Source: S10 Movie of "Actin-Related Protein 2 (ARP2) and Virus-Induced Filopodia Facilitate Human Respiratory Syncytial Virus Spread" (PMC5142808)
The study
The authors infect human lung epithelial A549 cells with RSV, with or without siRNA knockdown of ARP2, part of the ARP2/3 actin-nucleating complex, and test what ARP2 does in infection.

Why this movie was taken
It belongs to a set of four using confluent monolayers, mock-infected or infected, with control or ARP2 siRNA. This is the infected, control-siRNA condition: siControl for 48 h, then RSV-GFP at MOI 0.1. Red is LifeAct-TagRFP, stably expressed and labelling F-actin. Green is GFP made from the viral genome, marking cells expressing viral genes. Blue is most likely the SiR-DNA nuclear dye given in the methods. Single panel, live confocal, 63x objective, one frame every 5 min. Imaging began 24 h after infection; the printed clock counts from the start of imaging, 0:00 to 20:40 h, although the caption says 24 to 48 h post-infection. No scale is given.

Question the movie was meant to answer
How do infected and uninfected cells, the monolayer and the GFP signal behave over time in control-siRNA cells?

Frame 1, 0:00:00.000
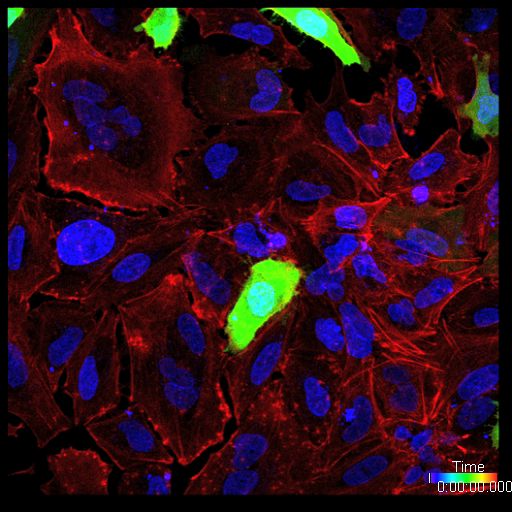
This is a layer of A549 lung epithelial cells with ARP2 left intact, one day into RSV infection. RSV enters by membrane fusion, and its polymerase then transcribes and copies the RNA genome in the cytoplasm. GFP is made from that genome, so it reports viral gene expression in a cell, not virus release. Known from other work, RSV buds from the plasma membrane, often as filaments, and its fusion protein can merge neighbouring cells. ARP2/3 nucleates the branched actin that drives lamellipodia; this control shows how cells move and infection spreads when that machinery is available.

Infection is still scattered, as expected at MOI 0.1: a few cells are filled with GFP, including one surrounded by GFP-negative neighbours, while a few others are dim, probably at an earlier stage or expressing less. The bright cells remain attached, with intact nuclei. LifeAct shows uninfected cells carrying stress fibres and actin-rich, ruffled edges, and the layer has gaps into which cells could move. One very large cell holds a cluster of nuclei or lobes but lacks clear GFP, so failed division is as plausible as viral fusion. Small DNA-dye-positive fragments suggest some cells have already died, though not necessarily from infection.

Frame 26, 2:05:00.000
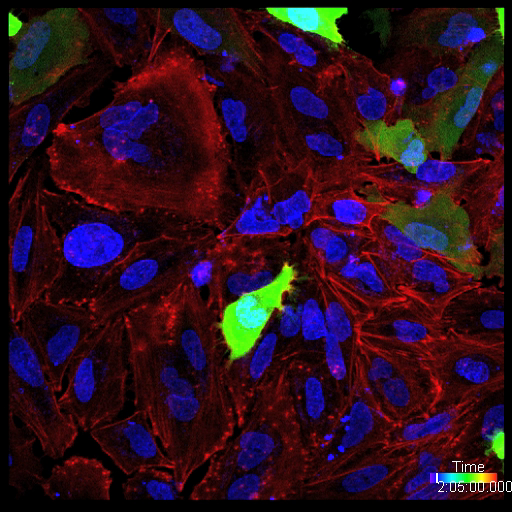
The monolayer is closing its gaps by crawling, and infected cells take part. Over two hours, GFP-negative cells spread into much of the open space beside the upper bright cell. A moderately GFP-positive cell moves inward from the right edge, first stretched out, then with a broad, lobed front, so viral gene expression has not stopped migration. The giant multinucleated cell polarises too: actin-rich ruffles build along the side facing its neighbours and that edge advances, while its opposite side withdraws. Such ruffles fit branched-actin assembly by ARP2/3, although LifeAct shows only F-actin, not what nucleated it.

The dim infected cell right of centre gains GFP gradually, probably as viral transcription and reporter protein build up. The central bright cell narrows to a tapered end with fine projections, which could be filopodia, retraction fibres or virus-associated filaments. It has not visibly merged with a neighbour, and the giant cell still lacks clear GFP, which weakens viral fusion as its origin.

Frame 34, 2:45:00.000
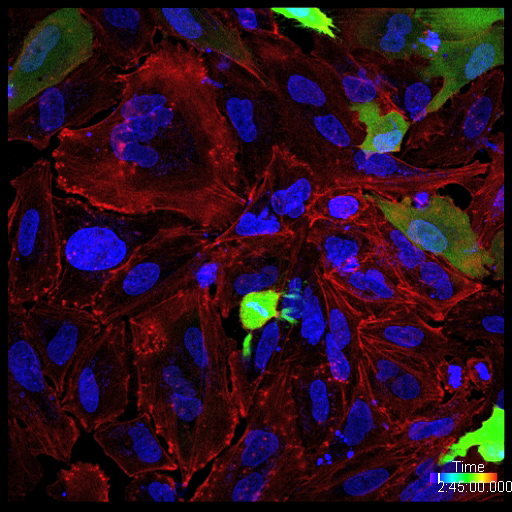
Two cells are rounding up, one dividing and the other, infected, probably in mitosis. Near the lower right edge, a GFP-negative cell condenses its chromosomes by 2:10, aligns them into a plate by about 2:25 and has separated them into two compact sets by 2:45, each bordered by cortical F-actin. The monolayer is therefore also adding cells.

The central GFP-bright cell contracts, mostly after 2:20, leaving GFP-filled strands attached toward neighbours and a tail behind. Its speckled nucleus condenses into a bar resembling a metaphase plate. Adhesion loss and cortical tension during mitotic rounding would explain this, although early death remains possible until the chromosomes separate. Its earlier fine projections now look largely like retraction fibres, without excluding viral filaments; the strands show continuing attachment, not virus transfer or fusion.

Another GFP-bright cell spreads inward at the lower right with a broad front, so strong viral gene expression is compatible with motility.

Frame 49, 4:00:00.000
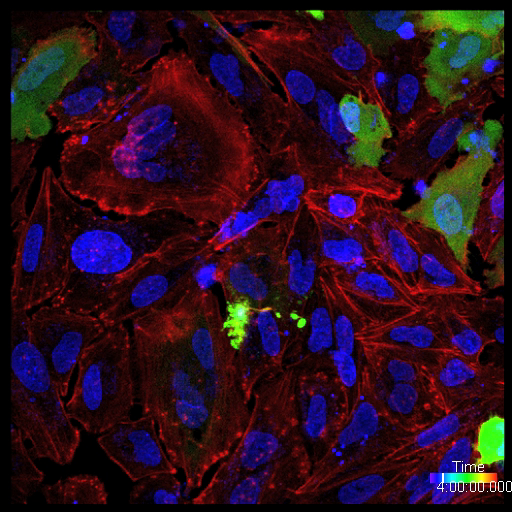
The central infected cell is dying, probably in the middle of mitosis. Its condensed chromosome bar persists until 2:50; by 2:55, about when separation would be due, the smooth GFP-filled body has broken into granular, bleb-like clumps, the bar is gone from view and no daughter nuclei follow. Apoptosis-like blebbing after mitotic entry fits best, although a cell rounding above the confocal plane could leave similar adherent remnants. Its strands toward neighbours shrink into isolated GFP-positive pieces.

Faint GFP now shows in the cell just above these remnants and in the multinucleated cell below. In the multinucleated cell it was already creeping up by about 2:15, before the breakdown, and it rises smoothly without a jump, so its own earlier infection explains it. For the cell lying against the remnants, earlier infection is likely too, but uptake of debris or GFP transfer remains possible.

Infected cells differ in motility. The lower-right bright cell withdraws its front by 3:10 and compacts, while the upper-right one tapers to a point, then pushes out a broad lobe. Meanwhile the uninfected division completes: both daughters have decondensed nuclei and rejoin the layer.

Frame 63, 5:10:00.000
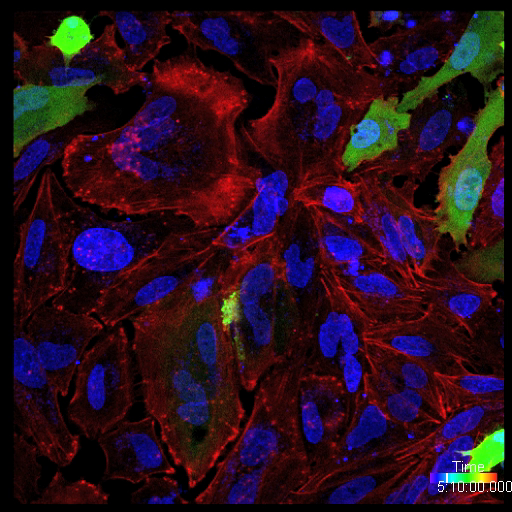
The layer is pulling apart locally as well as closing. From about 4:35 a gap opens between the giant cell and its neighbour on the right: the neighbour's edge becomes a concave, F-actin-lined arc while the giant cell's single front splits into two ruffled lobes. Contractile tension probably broke a weak contact as protrusion continued beside it.

Infected cells keep changing shape. The upper-right cell stretches into a long process that approaches the compact GFP-bright cell, which redirects its lobes from downward to toward it. They appear to touch by 5:10, but their outlines remain distinct, so this is not evidence of fusion. The lower-right bright cell extends a pointed front again, so its earlier rounding was reversible. A rounded, very bright cell enters at the upper left by 5:00, trailing a thin strand; it is probably poorly adherent, but not demonstrably dying.

The central remnants shrink further and most scattered pieces vanish, through detachment or uptake. GFP in the multinucleated cell below persists, favouring its own viral expression.

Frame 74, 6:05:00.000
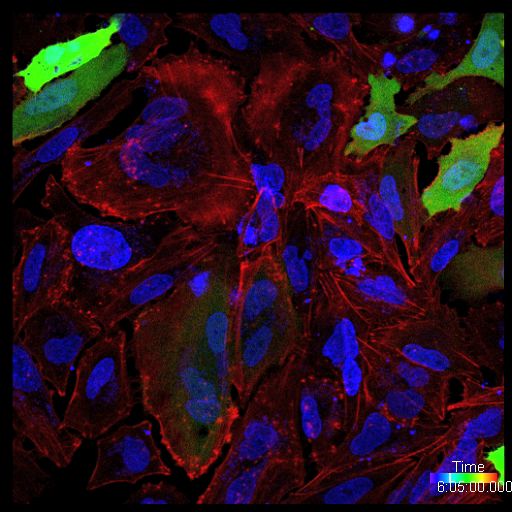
The monolayer is resealing, and adhesion in infected cells proves dynamic. The very bright upper-left cell, which I called probably poorly adherent, spreads within ten minutes and elongates, so high viral gene expression has not abolished attachment. Its dimmer infected neighbour stretches alongside into the adjacent gap. At the upper right, the contact between two infected cells parts as the long process withdraws: a transient touch, not fusion. The cell below pulls in its trailing end and broadens.

The giant cell's right-hand neighbour replaces its concave edge with a ruffled front and largely refills the tear, consistent with tension giving way to protrusion. Below the giant cell, a pointed extension retracts within about five minutes, suggesting sudden adhesion release.

The central remnants vanish abruptly between 5:20 and 5:30, more like detachment than gradual digestion. GFP becomes clearer in the cell to their right, and faintly in another near the right-hand infected cells; new viral expression is likely, though the route of infection is unseen.

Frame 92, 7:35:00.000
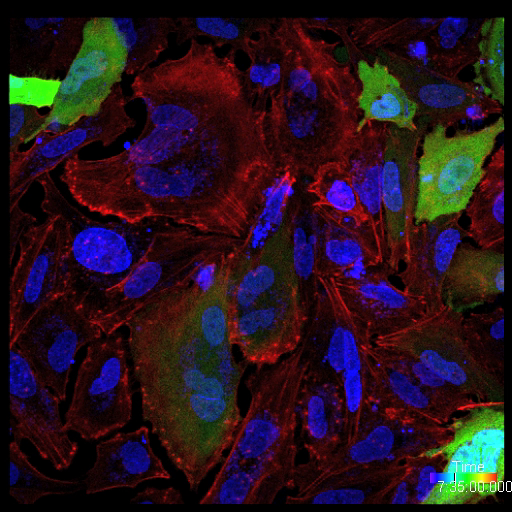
The layer keeps rearranging by cells squeezing past and parting from one another, infected or not. Just right of the giant cell, a GFP-negative cell pulls free of the narrow cell below it by about 6:35. Its folded nucleus then travels up the seam that had torn earlier, probably deformed by the tight passage, and the seam itself is now largely closed. On the giant cell's other flank, contraction leaves concave, F-actin-lined gaps.

Infected cells migrate independently. At the upper left, the very bright cell is sliding out of the field, narrowed to a band still touching its dimmer neighbour, which moves inward and trails a thin tail. At the lower right, a very bright infected cell spreads into view between 7:20 and 7:35, too fast for new infection to explain. The faintly GFP-positive binucleate cell drops its pointed tail in the same interval and forms a ruffled edge, consistent with adhesion release followed by branched-actin protrusion.

GFP appears faintly in one more lower-right cell, probably as an earlier infection reaches detectable expression. No fusion is visible.

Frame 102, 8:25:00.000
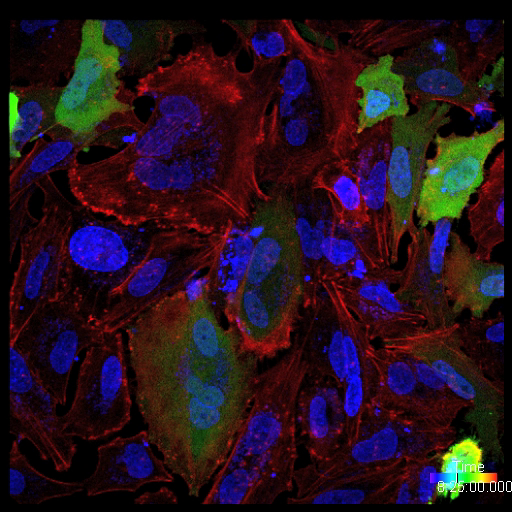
The monolayer fills space as cells let go: when one contracts, its neighbours move in. The narrow GFP-negative cell below the giant cell pulls its F-actin-rich tip away from the former seam, fastest after about 7:50, and its nucleus shortens and shifts back. Its faintly GFP-positive binucleate neighbour extends upward into that space, while the cell right of the giant spreads down to meet it.

The very bright infected cell at the lower right contracts from a broad sheet into a compact, fringed body by about 8:10. Its recent spreading was therefore brief; reversible rounding, mitosis or early death are all possible, with no fragmentation visible yet. A dimmer infected cell appears to extend toward the vacated area.

Between the two bright right-hand cells, a weakly GFP-positive cell grows a fan-shaped, lobed protrusion upward, as branched-actin assembly would produce, so viral expression again coexists with protrusion. Its edges stay distinct from theirs, with no sign of fusion.

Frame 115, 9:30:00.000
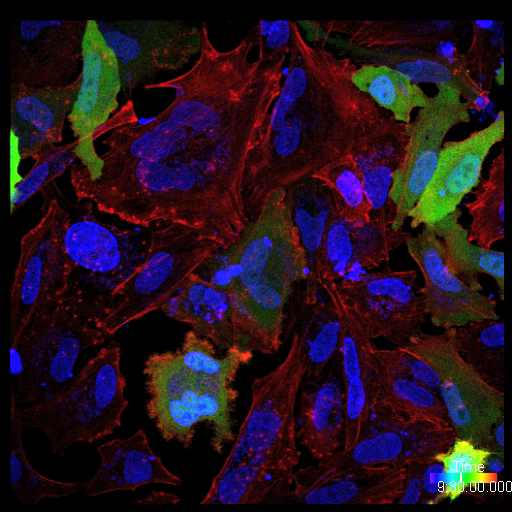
The large, multinucleated GFP-positive cell at lower centre suddenly loses its grip and contracts, reopening the layer. Still broad at 8:55, by 9:00 it has pulled in from every side, leaving a fringe of probable retraction fibres; actomyosin tension overcoming its adhesions would explain such speed. Its F-actin-rich rim then becomes lobed. The simultaneous rise in GFP and DNA-dye signal probably reflects thickening, not a burst of viral expression. Its nuclei stay intact, so neither mitosis nor death is established. It was already multinucleated, leaving fusion or failed division as its origin.

The narrow cell that had let go of the seam moves down beside the binucleate cell and spreads into the edge of the gap, while most of it stays open; DNA-dye-positive granules beside its intact nucleus may be engulfed debris. The giant cell's upper ruffles give way to concave F-actin arcs, a shift from protrusion to tension.

The very bright lower-right cell stays compact and spiky, without visible daughters or fragmentation. Below the bright right-hand cell, a narrow cell broadens and now shows faint GFP.

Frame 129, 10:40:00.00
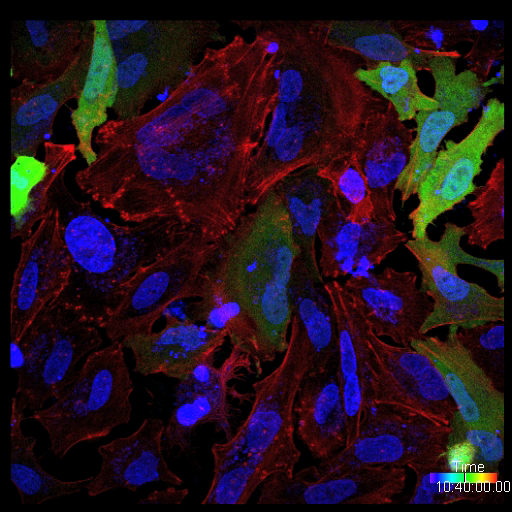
The multinucleated infected cell is dying, so its sudden contraction at 9:00 now looks like the start of death. By about 10:05 its body has shrunk back onto branching F-actin strands, and a faint GFP-filled bubble has swollen beside it. More rounded blebs follow by 10:15, and cytoplasmic GFP is nearly gone by 10:30 while its nuclei collapse into compact masses. Soluble GFP disappearing while LifeAct stays on the strands suggests a leaking plasma membrane, so lytic death, or apoptosis ending in secondary necrosis, is likely; no marker here separates them.

The very bright lower-right cell shrinks to a small granular remnant, mostly after 9:55, now favouring death over mitosis.

The granule-bearing neighbour flattens along the dying cell's upper border and gains faint GFP. Its own earlier infection is probable, though uptake of released material is possible. Elsewhere repair continues: the giant cell replaces its concave upper arcs with a ruffled edge, largely filling that gap.

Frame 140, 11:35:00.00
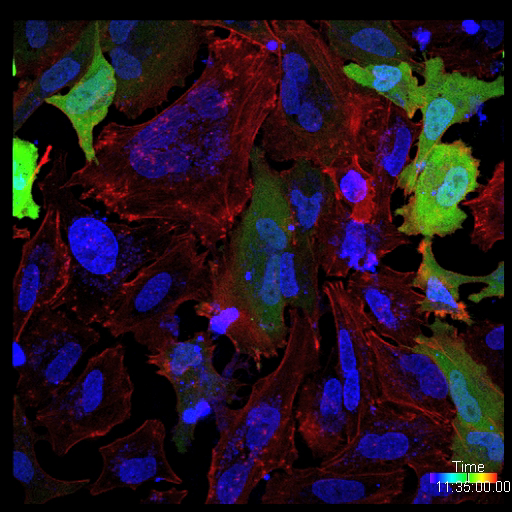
Death and cleanup now run alongside migration. At the lower right, the shrunken GFP-bright remnant breaks into round beads at 11:15 and is essentially gone by 11:25, confirming death rather than mitosis. The faintly GFP-positive, granule-bearing cell extends down over the dead multinucleated cell, whose compact nuclei now lie within or beneath its outline. This is probably engulfment, which would explain its older granules, although crawling over the corpse looks similar.

The bright right-hand infected cell loses its long upper process between 11:00 and 11:10, then broadens with ruffles on several sides: adhesion release followed by unpolarised protrusion. A weakly infected cell below it contracts abruptly after 11:25, leaving an F-actin-rich fringe and uncovering another infected cell that reaches in from the field's edge and keeps a thin contact with the bright one.

The seam right of the giant cell reopens around 11:10, and cells on both sides largely refill it. Below, a second narrow cell, separate from the granule-bearing one, slides up along the binucleate infected cell and brings its nucleus beside the other two. Its nucleus holds clearly less GFP than they do, so it is overlapping or pressed alongside, not fused.

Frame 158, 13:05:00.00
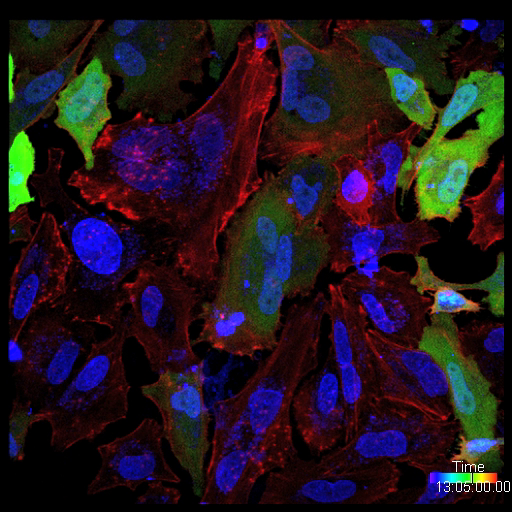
Tension now opens as much space as protrusion fills. The giant cell swaps its upper ruffles for one long concave arc lined by F-actin bundles, fully formed by about 12:35, while the dim-GFP cell above advances a lobed edge into part of the gap. The bright right-hand infected cell pushes out an upper-right lobe from about 12:05. Its thin contact with the infected tissue below parts between 12:20 and 12:35, and a granule-bearing GFP-negative cell spreads into the freed space. Two small infected cells at the lower right stay contracted with dense, bright nuclei, possibly early death.

Viral expression is broadening at low levels: faint GFP is now clearer in the cell right of the giant, and in the granule-bearing cell that crawled over the corpse. As that cell moves down, the corpse's compact nuclei disappear and faint DNA-dye debris remains outside it, which weakens my engulfment reading. The central infected cell and its neighbour keep different GFP levels, arguing against cytoplasmic fusion.

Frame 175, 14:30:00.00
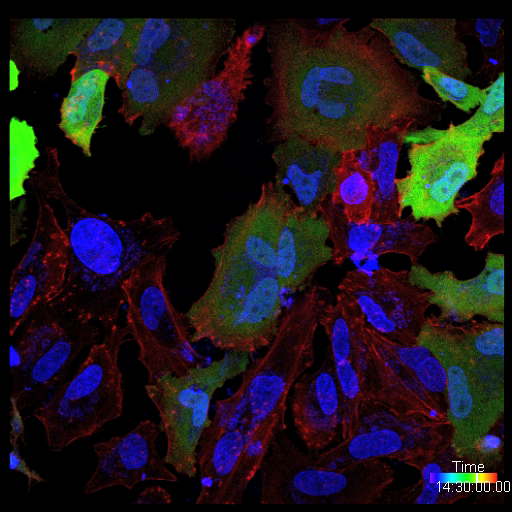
An infected cell fuses with an uninfected neighbour at the lower right, and this is direct evidence of it. Until 14:10 the elongated infected cell is bright and meets a GFP-negative cell at a sharp border. By 14:15 its cytoplasmic GFP has fallen by nearly half while the neighbour's whole cytoplasm lights up; the two nuclei lag behind, then match by 14:20 at about half the donor's old level, and the border is gone. GFP mixing through an opened membrane, then exchanging more slowly through nuclear pores, explains this; spreading over the neighbour would not dim the donor's nucleus. RSV fusion protein on infected cells is known to merge them with neighbours (PMC3749528), though it is not labelled here. The central infected cells show no such step: the narrow one brightens gradually, as its own viral expression would.

The giant cell's tension finally overcomes its adhesion: after 14:20 it tears loose on its left and lower sides and by 14:30 has collapsed toward its upper anchor, doubling the open area from about 9% to 18% of the field. Beforehand, F-actin bundles converged on its left tip while its concave upper arc persisted, as expected under rising actomyosin load. It never showed clear GFP, so infection need not be the cause; its crowded nuclei could mark early death.

Of the two contracted infected cells nearby, one fades after 13:35 and disappears, probably dead; the other shrinks to a small DNA-dye-positive remnant.

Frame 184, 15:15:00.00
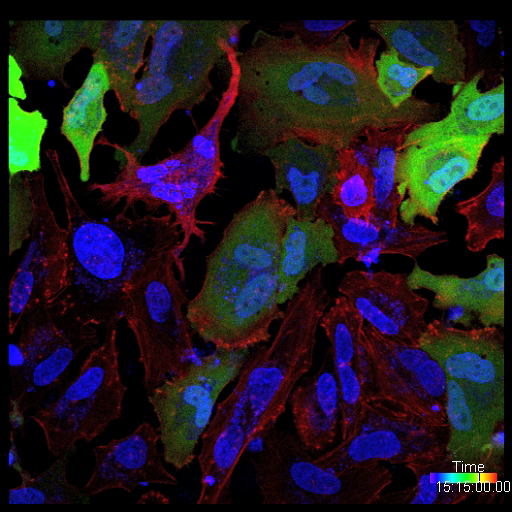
The giant cell is recovering rather than dying, which weakens my early-death reading. Within ten minutes of its collapse it spreads back down into the hole, ragged-edged, then draws its attachment above into a long tail and by 15:15 sends F-actin-rich branches toward its neighbours. Released tension probably let it protrude again and re-anchor. Its nuclei are tightly furrowed and lobed, perhaps squeezed by the contraction, so later death is not excluded. The cell above sends a faintly GFP-positive tongue down to it, and the cell to its right spreads into the vacated space.

The central infected cells are visibly separate: a cleft appears between them from about 14:45, and by 15:15 a distinct edge divides the binucleate cell from its narrow neighbour, which is now the brighter of the two. At the lower right, by contrast, the two nuclei of the newly fused cell draw together within one GFP field and keep equal brightness, as expected of a syncytium.

The small GFP-bright cell at the upper right balls up by 14:45, then respreads, another reversible contraction.

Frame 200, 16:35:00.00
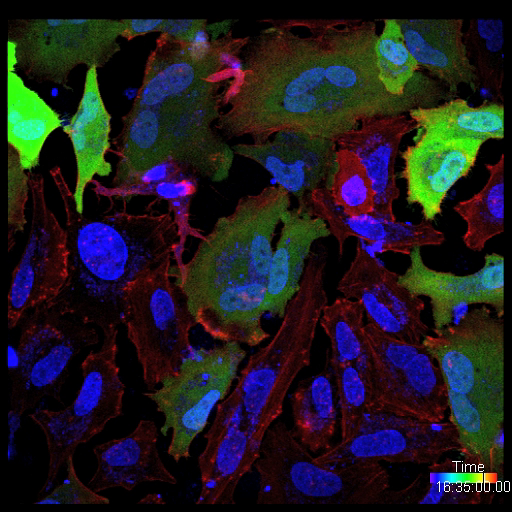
The giant cell now looks to be dying, so its recovery was brief. Its furrowed nuclei collapse into a few dense, smooth masses by about 15:55, edged by F-actin-rich patches, while its branches stay fixed instead of extending. This fits apoptosis-like condensation, though no marker confirms it, and it still lacks clear GFP. The faintly GFP-positive neighbour above spreads into its territory, probably sliding beneath it. Its upper body and tail drop from view at 15:55, return, then drop again, so lifting out of the focal plane is likelier than rupture.

The very bright upper-left cell sends a process to its infected neighbour by 15:55, then withdraws by 16:35, leaving fine strands. Their unequal GFP argues against fusion.

The central infected pair stays unfused. From about 16:10 three nuclei crowd together and the lower border becomes hard to see, but the cleft above persists and widens and the narrow cell keeps visibly brighter GFP right up to the contact, so the cells overlap without mixing. At the lower right, the syncytium's paired nuclei stay together at equal, slowly rising GFP.

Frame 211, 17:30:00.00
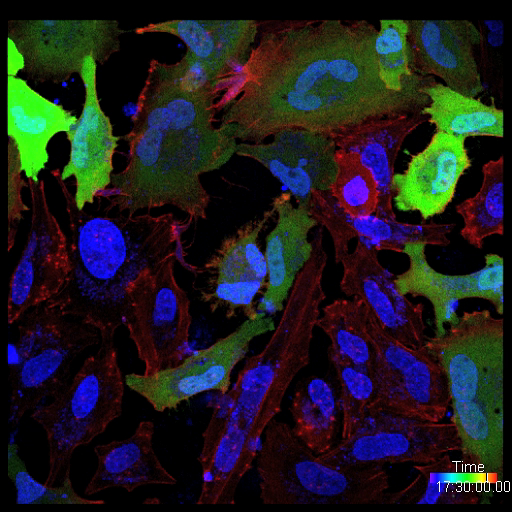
The central binucleate infected cell loses adhesion all at once. Between 17:05 and 17:10 it contracts from its left and lower sides, leaving its narrow neighbour spread with its own nucleus, which confirms overlap rather than fusion. Its nuclei then become compact and brighter in the DNA dye within a spiky F-actin rim. The contraction resembles that of the earlier multinucleated cell, so early death is probable, but its GFP is retained, so nothing yet shows a leaking membrane. The infected cell below stretches a process into the vacated space.

The giant cell's dense nuclei and body disappear from view by 16:55, leaving F-actin-rich strands. Death followed by detachment is likely, although lifting out of focus remains possible. Its faintly GFP-positive neighbour sweeps a lobed front across the site, probably closing the gap by branched-actin protrusion.

The two bright right-hand infected cells narrow their contact by 17:10 as the lower one draws in its side, leaving fine strands behind. They stay joined along a short border marked by a thin dark line, which argues against fusion.

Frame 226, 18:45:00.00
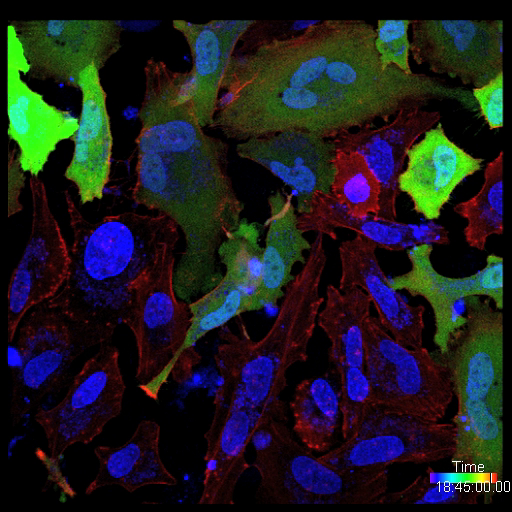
The central binucleate infected cell now completes its death, while infected neighbours fill its place. By 18:10 its body has shrunk onto branching F-actin strands, and by 18:45 its two nuclei are reduced to small dense masses. It keeps its GFP throughout the shrinkage, unlike the earlier multinucleated cell, so apoptosis-like condensation fits better here than rupture; neighbours cover it from about 18:20, so a late leak would be hidden. The infected cell below, the same granule-bearing cell that crawled over the first corpse, pushes up and over the remnants, trailing a long tail with an F-actin-rich tip. Engulfment is possible, but crawling over them looks similar. The faintly GFP-positive cell that crossed the giant cell's site extends a broad tongue down beside it, closing much of the hole, so infected cells still repair the layer.

The bright right-hand pair stay in contact until about 18:10, then pull apart with distinct outlines, still arguing against fusion. The large multinucleated cell reaches a point into the freed space.

At the lower left, a faintly infected cell collapses to an F-actin-rich strip by 18:20, either retracting out of view or dying.

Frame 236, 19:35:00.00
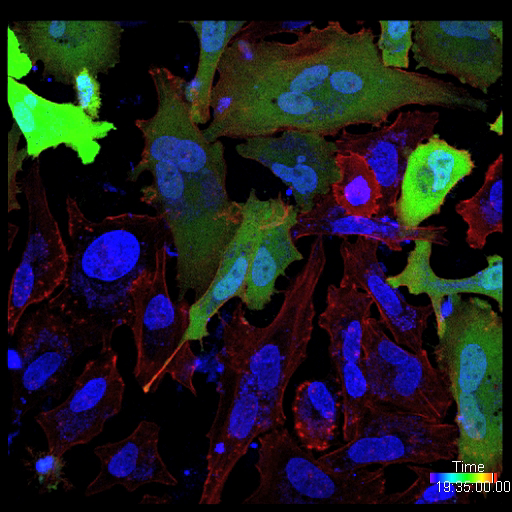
A moderately GFP-positive infected cell at the upper left suddenly loses adhesion, and its very bright neighbour takes the space. Still elongated at 19:00, it has collapsed to its upper end by 19:10; its nucleus then becomes compact and bright within a ragged remnant. This resembles the contractions that preceded earlier deaths, so early death is likely but unproven. The bright neighbour pushes a lobe into the gap within those ten minutes and later splits its front, so strong viral expression still permits protrusion.

At the lower left, the collapsed cell reappears by 18:55 as a dense nucleus in a spiky rim and never respreads, now favouring death.

In the centre, the dead cell's dense nuclei disappear while infected neighbours cover the site; engulfment, detachment or covering could explain this. The lower cell's tail thins to an F-actin-rich strand. The two neighbours share similar GFP, but a faint seam and notch suggest contact, not fusion.

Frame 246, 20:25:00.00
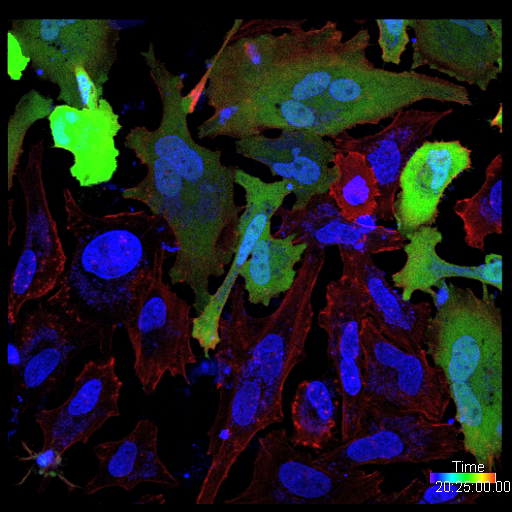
Infected cells move by advancing a front and then releasing the rear, even this late. The very bright upper-left cell keeps a broad, ragged front while its tail thins under tension. Between 20:15 and 20:25 the tail lets go and the rear snaps forward, probably by actomyosin contraction, leaving a compact but still spread cell. The collapsed neighbour above never respreads and its nucleus stays dense, strengthening the case for death.

The central infected cell pushes upward from about 20:00 as its nucleus, squeezed long, moves the same way. Its F-actin-rich strand vanishes after 20:10, and the old tail broadens into a small ruffled foot. A gap now opens along much of its border with its neighbour, supporting contact rather than fusion. At the lower right, the fused cell's two nuclei stay paired and equally bright, and their GFP is still climbing, so the syncytium is alive and expressing viral genes.

At the top, a narrow infected cell withdraws, leaving an F-actin-rich strand. Death, movement and repair continue together, with many cells still GFP-negative.

